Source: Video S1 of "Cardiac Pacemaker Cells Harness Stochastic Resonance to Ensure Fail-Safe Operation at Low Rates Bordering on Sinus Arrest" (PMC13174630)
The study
The authors ask how varied signals among cells of the sinoatrial node (SAN), the heart's pacemaker, relate to heartbeat generation. They image calcium in intact mouse SAN tissue, record from isolated rabbit SAN cells given sine-wave or noise currents, and run computer models.

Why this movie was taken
It is part of the basic description of calcium activity in intact tissue. A whole mouse SAN preparation is loaded with the calcium indicator Fluo-4 (grey, brighter when calcium rises) and filmed with a high-speed sCMOS camera; no drug treatment is mentioned. Top: low-zoom view with printed labels (SVC and IVC, superior and inferior vena cava; HV, hepatic vein; septum; crista terminalis; SAN, green box). Middle: higher-magnification view of the red-boxed region in the central SAN. Bottom: the blue-boxed part of the middle view, with pink marking what the authors' PCA-based software classes as local calcium release after subtracting the tissue-wide signal. Pink is a computed overlay, not a second dye. Frame interval and scale are not given; whether the top and close-up views were recorded simultaneously is unclear.

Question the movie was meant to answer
What calcium signals occur in intact SAN tissue, and how are they distributed in space and time?

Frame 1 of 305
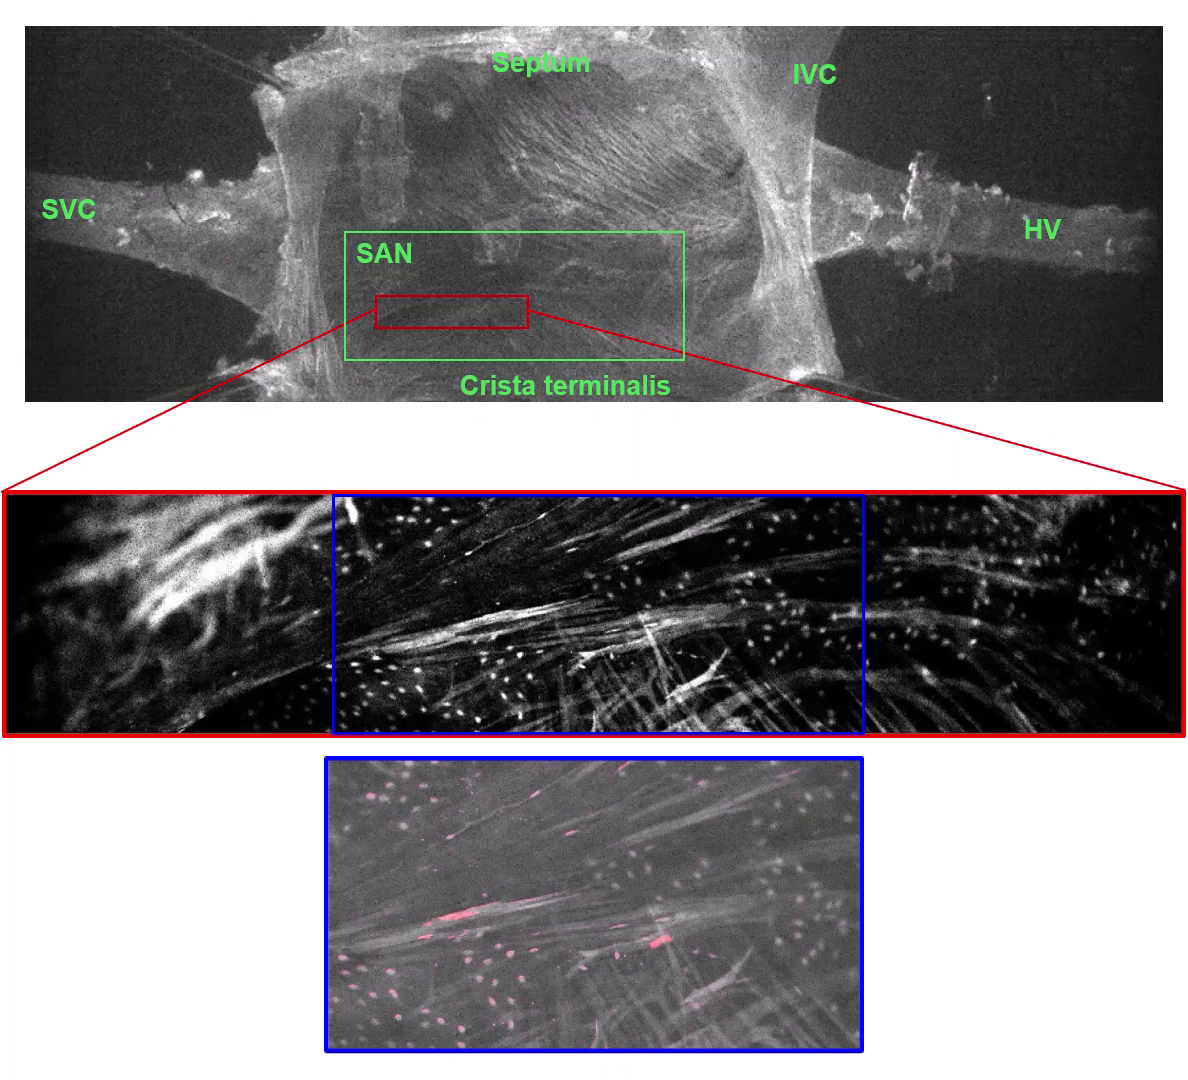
The sinoatrial node lies between the two caval veins, bordered by the crista terminalis and the septum, and its pacemaker myocytes start each heartbeat. In these cells, as known from other work, a slow diastolic depolarization driven by membrane currents is aided by local calcium releases from the sarcoplasmic reticulum through ryanodine receptors, with sodium-calcium exchange turning the released calcium into inward current. At threshold, the action potential opens L-type calcium channels and produces a whole-cell transient, which coupled neighbours share. The movie asks whether intact tissue does this uniformly or as a patchwork of different local signals.

Here, elongated myocytes form long, roughly parallel strands through the central node, crossed by a differently oriented meshwork of cells. The scattered compact spots are probably dye-rich nuclei or bodies of non-myocytes, and one thin beaded process may be a nerve fibre or interstitial cell.

The software assigns local release to short segments of a few strands while adjoining lengths are unmarked, so local activity appears patchy. It also marks many compact spots, which may be residual signal rather than release. The tissue could be between beats, but one frame cannot separate resting dye brightness from a calcium transient.

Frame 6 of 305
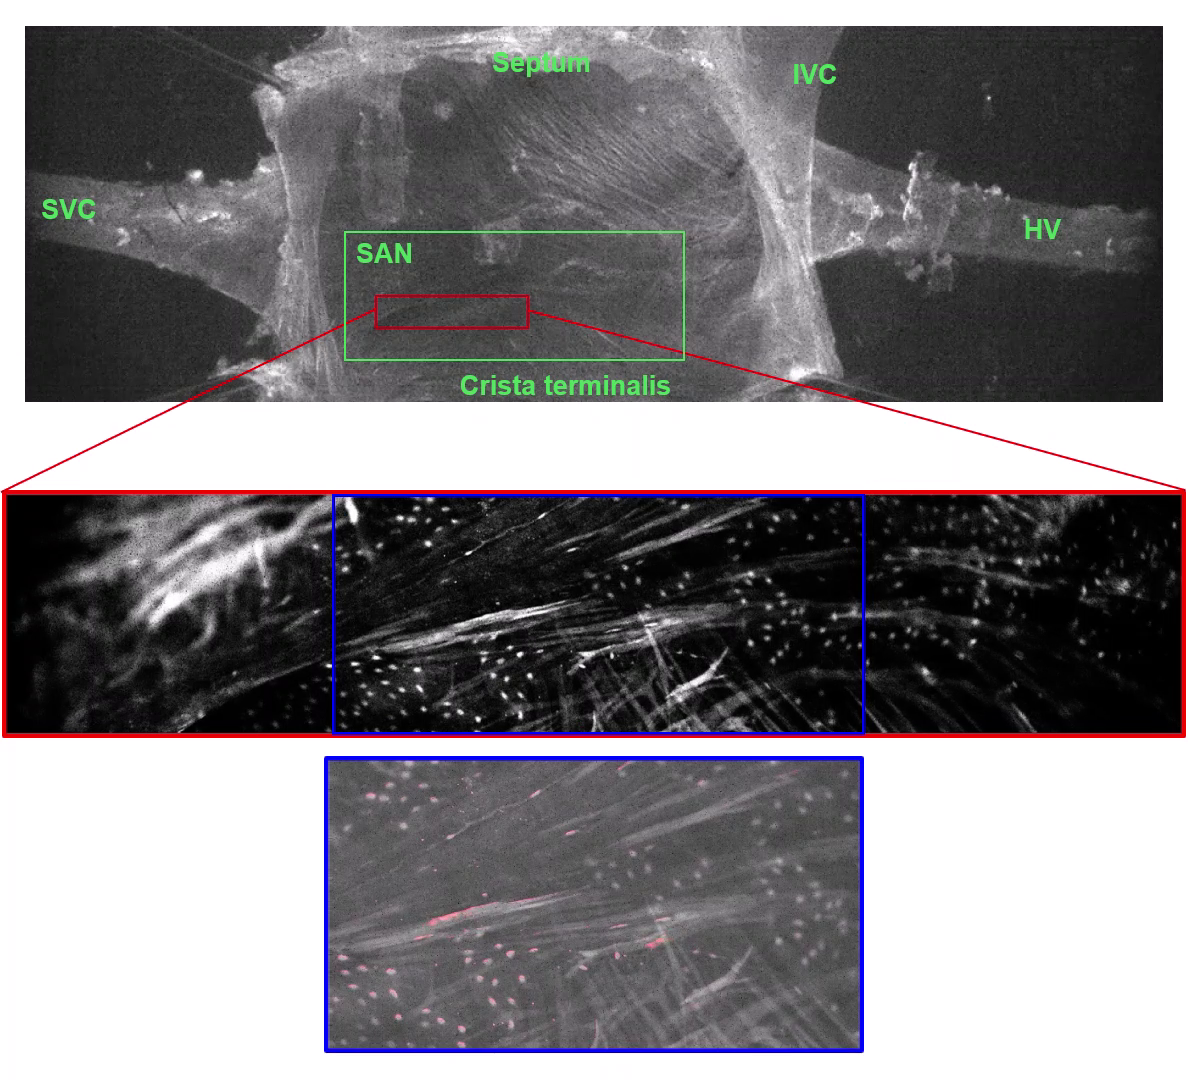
Nodal and septal myocytes are clearing calcium after a beat. In the low-zoom view and the unmarked close-up, Fluo-4 signal starts near its peak and then falls in the septal muscle, along the nodal strands and in the crossing meshwork, most clearly toward the inferior caval side. A smooth, widespread fall fits the decay of an action potential-triggered transient, as SERCA pumps calcium back into the sarcoplasmic reticulum and sodium-calcium exchange extrudes the rest. In these two views frame 1 therefore caught a shared transient, not rest.

In the marked close-up the same strands and meshwork are already dim and do not fall. This view shows another moment of the beat, so its marks should be timed against its own Fluo-4. By that measure the tissue is in diastole and two segments still hold more calcium than their neighbours: one in the main bundle, one in the strand beside the meshwork. Both patches shrink, which fits local release ending or slow clearance.

The compact spots barely change while the strands dim, which supports their being dye-rich nuclei or non-myocytes, and their marks probably reflect residual signal.

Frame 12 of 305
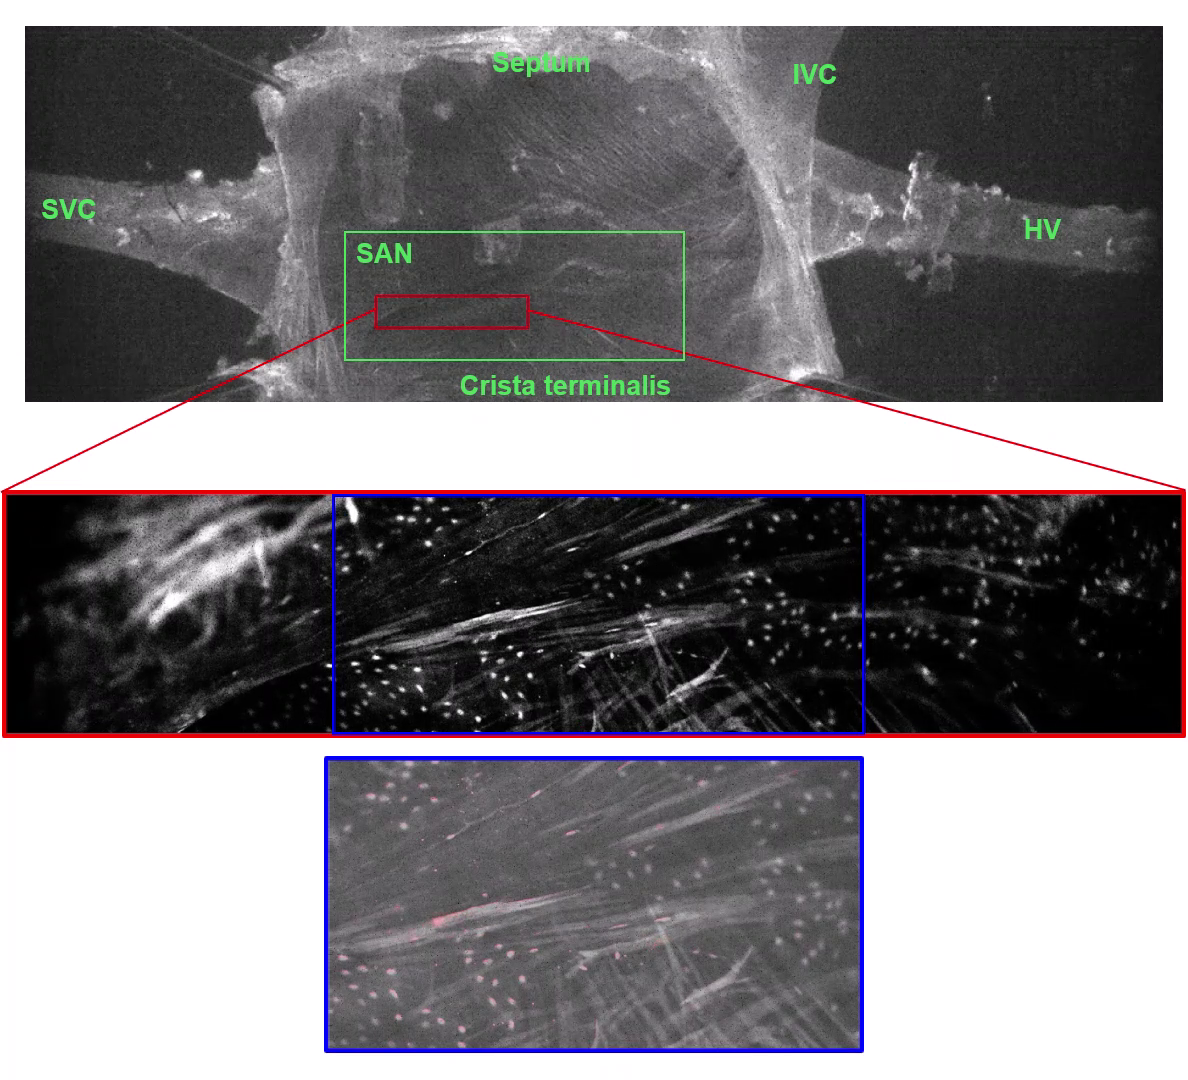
The central node is beginning a new beat in the marked close-up, while in the other two views nodal and septal muscle still relax. Fluo-4 in the marked view stays low until about frame 10 and then starts to climb in strands and meshwork together, as expected when an action potential, shared through coupled cells, opens L-type channels. The continued slow fall in the septal muscle and unmarked nodal strands belongs to another phase of the cycle, in which SERCA is probably refilling the sarcoplasmic reticulum.

The two local signals left from the previous beat end as this new one starts. The patch in the strand beside the meshwork fades to a trace, and the streak in the main bundle shortens to a small spot at its end toward the superior caval vein. No new segment lights up before the climb, so these frames show no local release leading into the beat. Many compact spots also lose their marks as the tissue brightens, although their own signal hardly changes, so part of the loss comes from the subtraction.

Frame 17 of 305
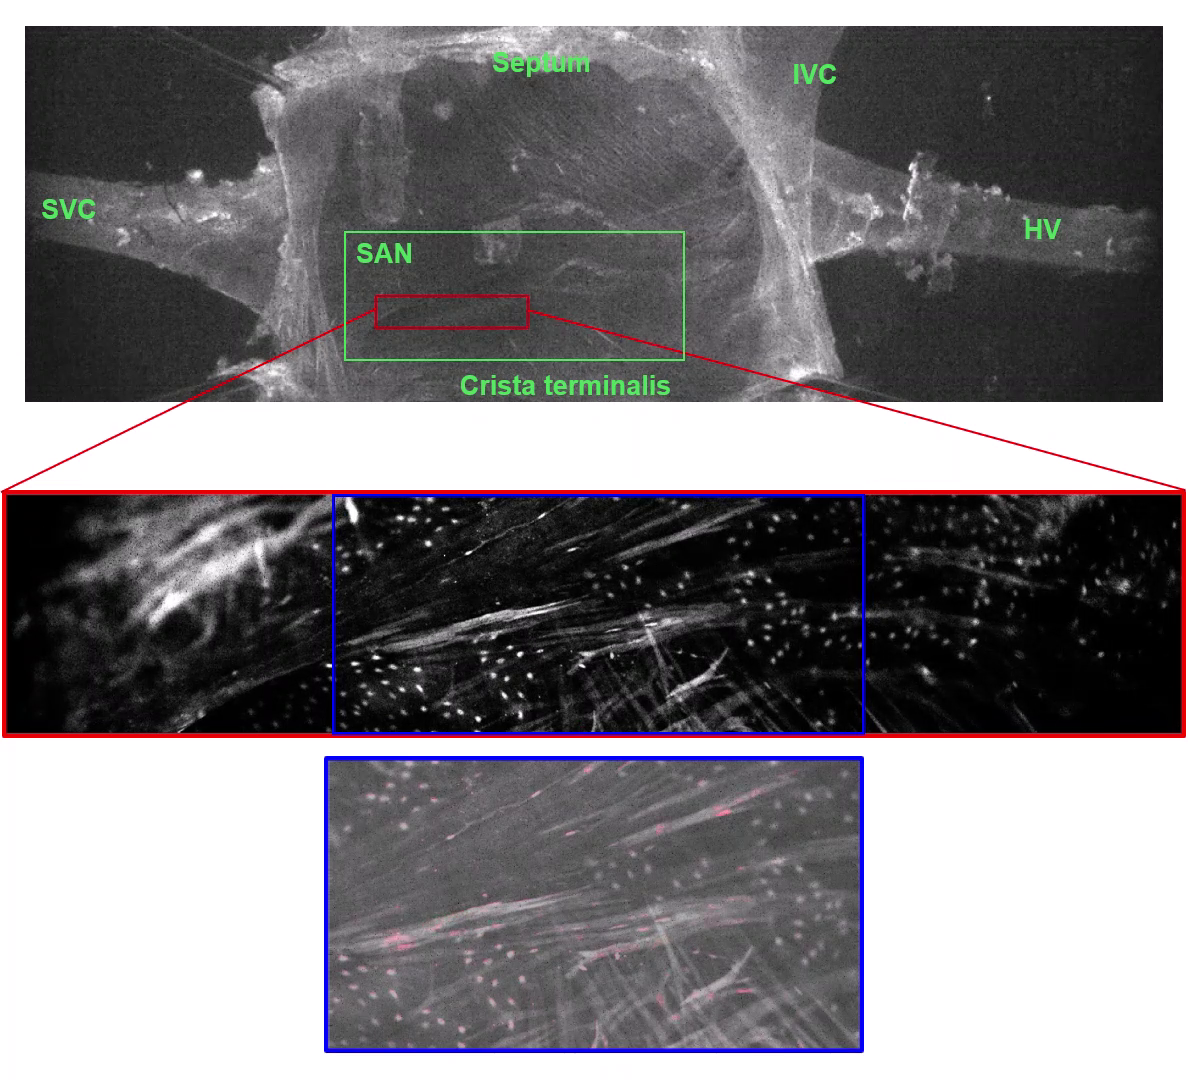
The central node fires a beat in the marked close-up, and cells differ in how much calcium they carry through it. Fluo-4 there climbs in strands and meshwork together and peaks around frame 16. Marks reach their minimum during the climb and then grow as the transient peaks: first in the septal-side strands toward the inferior caval vein, then near the superior caval end of the main bundle, with smaller ones in the meshwork.

Because they appear with the shared transient, these signals are probably cells whose ryanodine receptors release more, or go on releasing longer, than their neighbours, or cells that fire a little late. They do not look like late diastolic releases, which would grow while the tissue was still low. The staggered onsets, a few frames apart, show that cells in the centre of the node do not follow one uniform time course, although coupling keeps them within the same beat.

The septal muscle and the unmarked nodal strands are near their diastolic minimum at this point, which confirms that those views are out of step with the marked one.

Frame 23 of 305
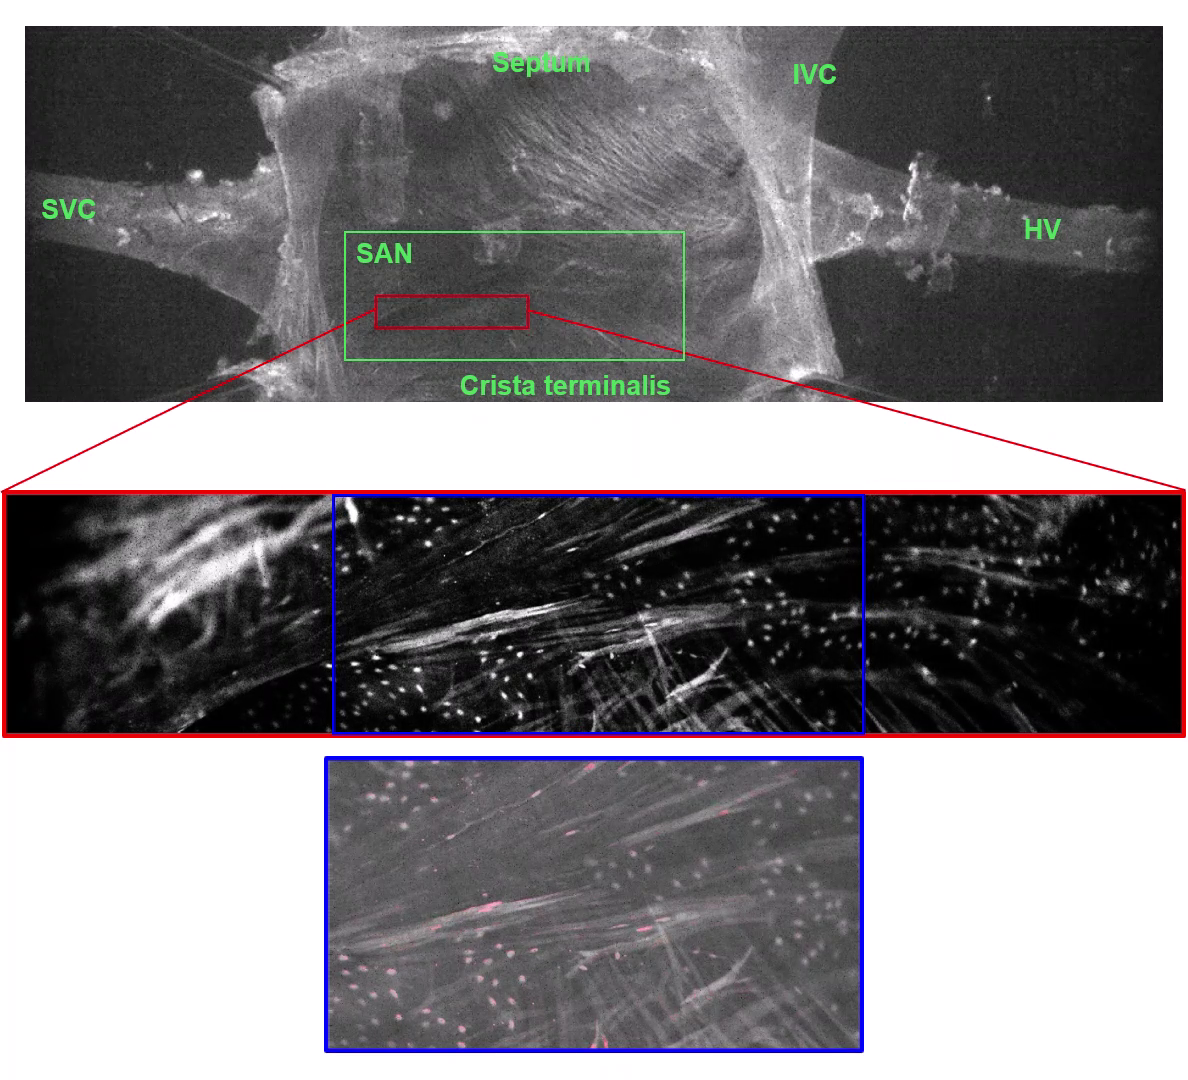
The marked cells are relaxing from their beat, while the other two views show a beat beginning. In the low-zoom view, where node and atrium can be compared directly, Fluo-4 jumps in the septal muscle within about two frames, and the central node rises within about a frame of it. The two are too close to name the leading site. The rise is far shorter than the decay that preceded it, as expected when L-type channels trigger fast sarcoplasmic reticulum release and SERCA clearance is slow.

In the marked close-up, tissue Fluo-4 falls throughout. Local signals are most widespread around frames 18–19, two to three frames after the shared peak, at the superior caval end of the main bundle, in the branched cell and in the meshwork. Most then fade within a few frames, while a mid-bundle segment stays marked. In isolated rabbit pacemaker cells, local releases begin on the descending part of the transient (PMC3695077), so early release during the decay is plausible here. A cell with a larger or slower transient would look alike. Nothing here shows marked sites starting the beat.

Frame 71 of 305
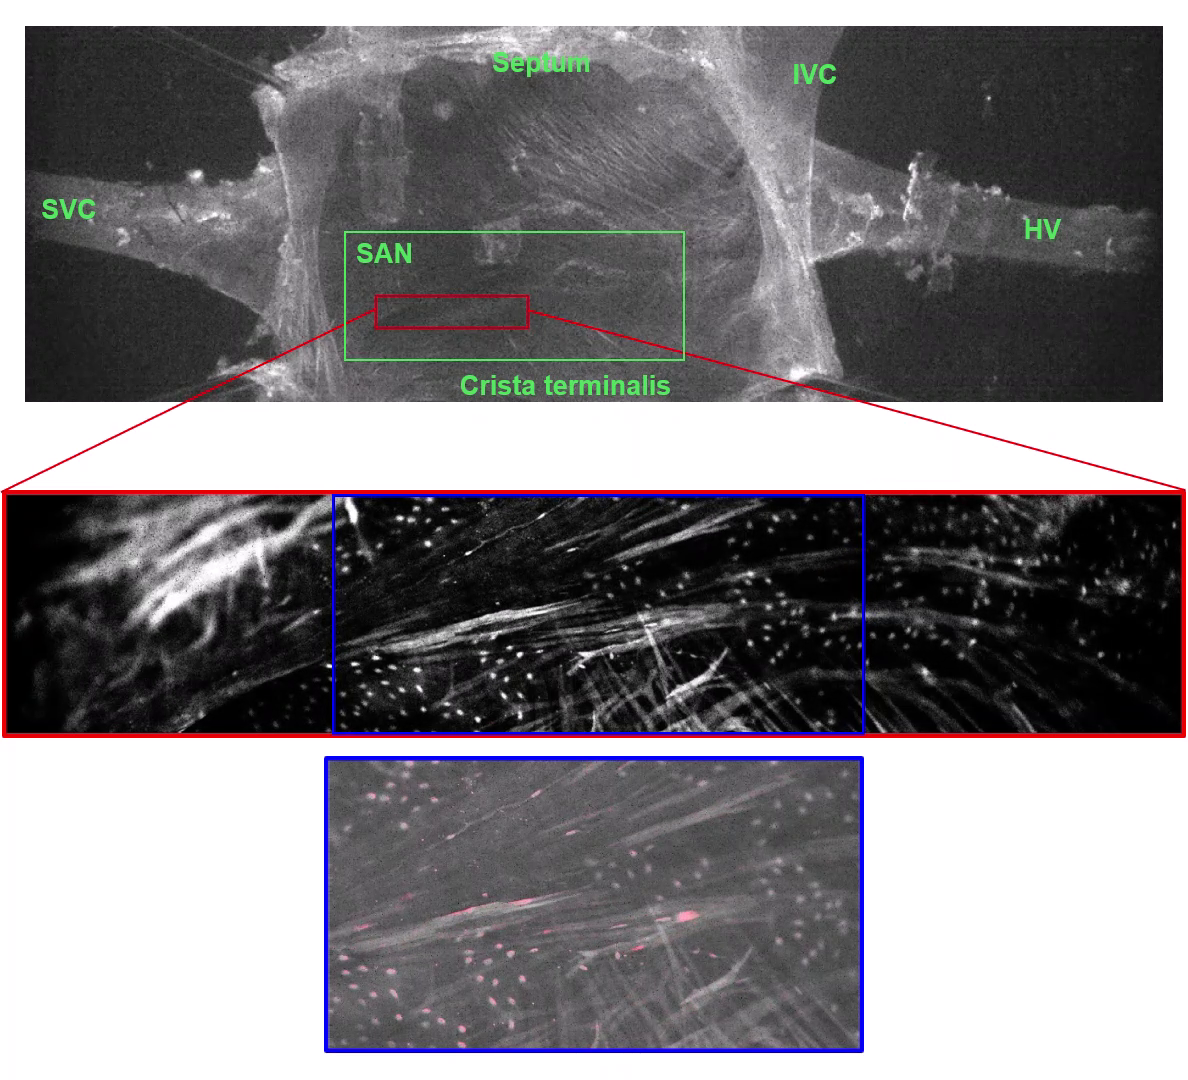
The node goes through two more beats, and the marked close-up repeats one order: the shared transient first, uneven local signals after it. Tissue Fluo-4 there peaks near frames 37 and 58. Marks are sparse on each upstroke and spread within two to three frames of each peak, in the meshwork, the branched cell and nearby strand segments. In the meshwork they mostly fade within about six frames.

One segment of the strand beside the meshwork behaves differently. Its patch enlarges with the beat near frame 58 and is still bright at frame 71, when its neighbours have nearly relaxed. Such a long, confined elevation suggests that ryanodine receptors there keep releasing, perhaps as a slow wave, or that clearance has failed locally. The patch was small after the beat near frame 16, so a permanently slow-clearing cell is less likely. Store load or receptor readiness could vary between beats, though neither is measured. As known from isolated cells, sodium-calcium exchange could turn a signal lasting this far into diastole into depolarizing current, but whether it helped pace the next beat is unresolved.

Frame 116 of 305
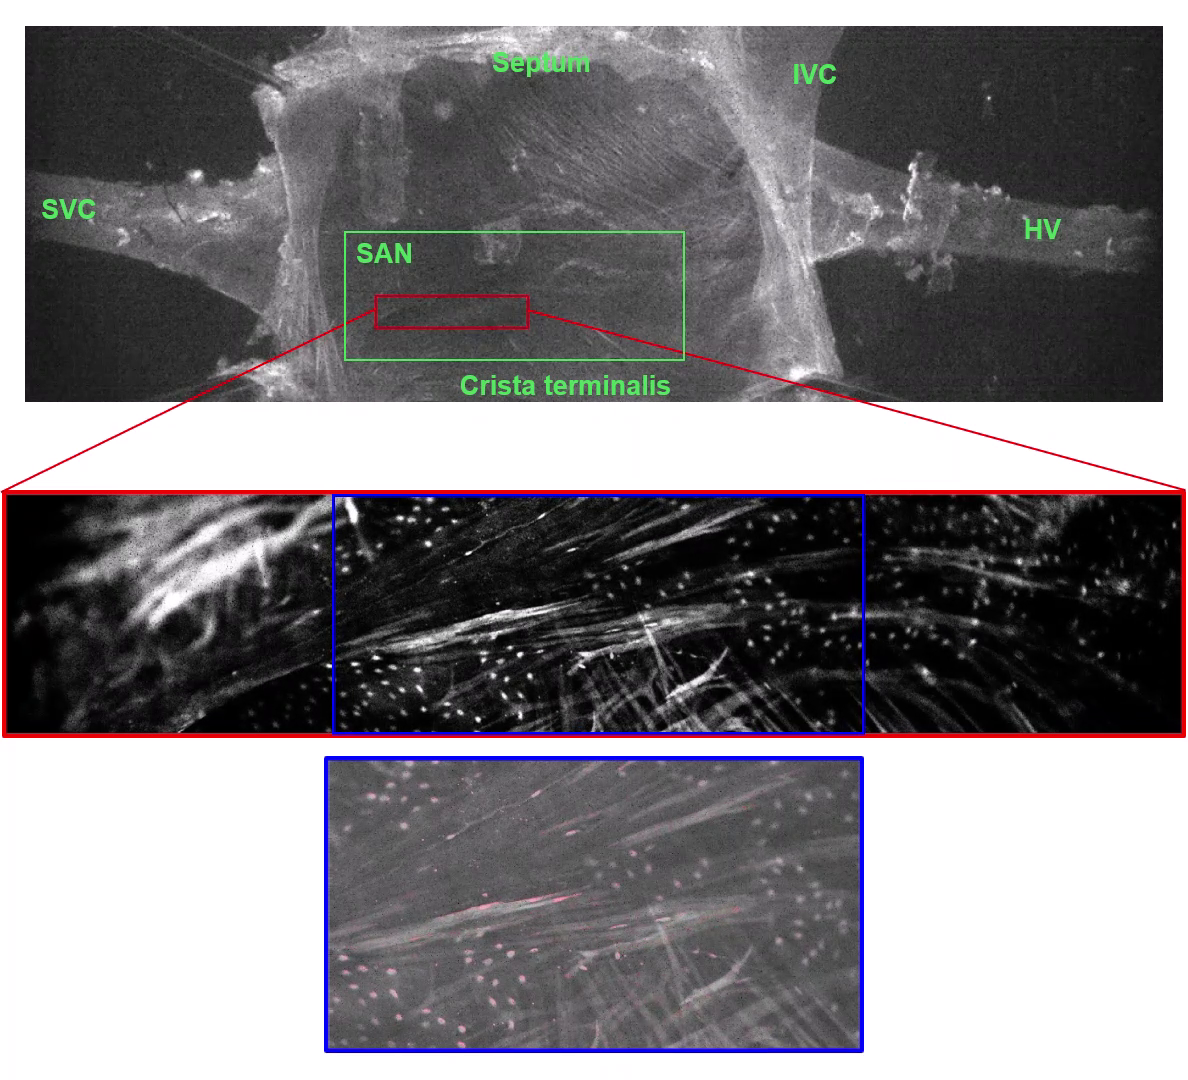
The node keeps a regular rhythm, but the cells with the strongest and longest local signals change from beat to beat. In the marked close-up, the beat peaking near frame 79 is followed by patches in the strand beside the meshwork. The beat near frame 100 is followed by a wider set in the branched cell, the meshwork, the neighbouring strand and the main bundle. The meshwork is marked earliest, already at the transient's peak, and fades within about eight frames. The longest mark then runs along one edge of the main bundle into late diastole.

The unmarked close-up shows that such signals are genuine Fluo-4 rises. In its beat near frame 90, one main-bundle segment and one segment of the strand beside the meshwork stay bright more than twice as long as the tissue average, about 14 frames at half height against 6. They rise with the shared upstroke rather than before it. A permanently slow-clearing cell should repeat this every beat, and these do not, so variable release or store load is more likely. The beat continues through this turnover, so no single patch is needed for each beat.

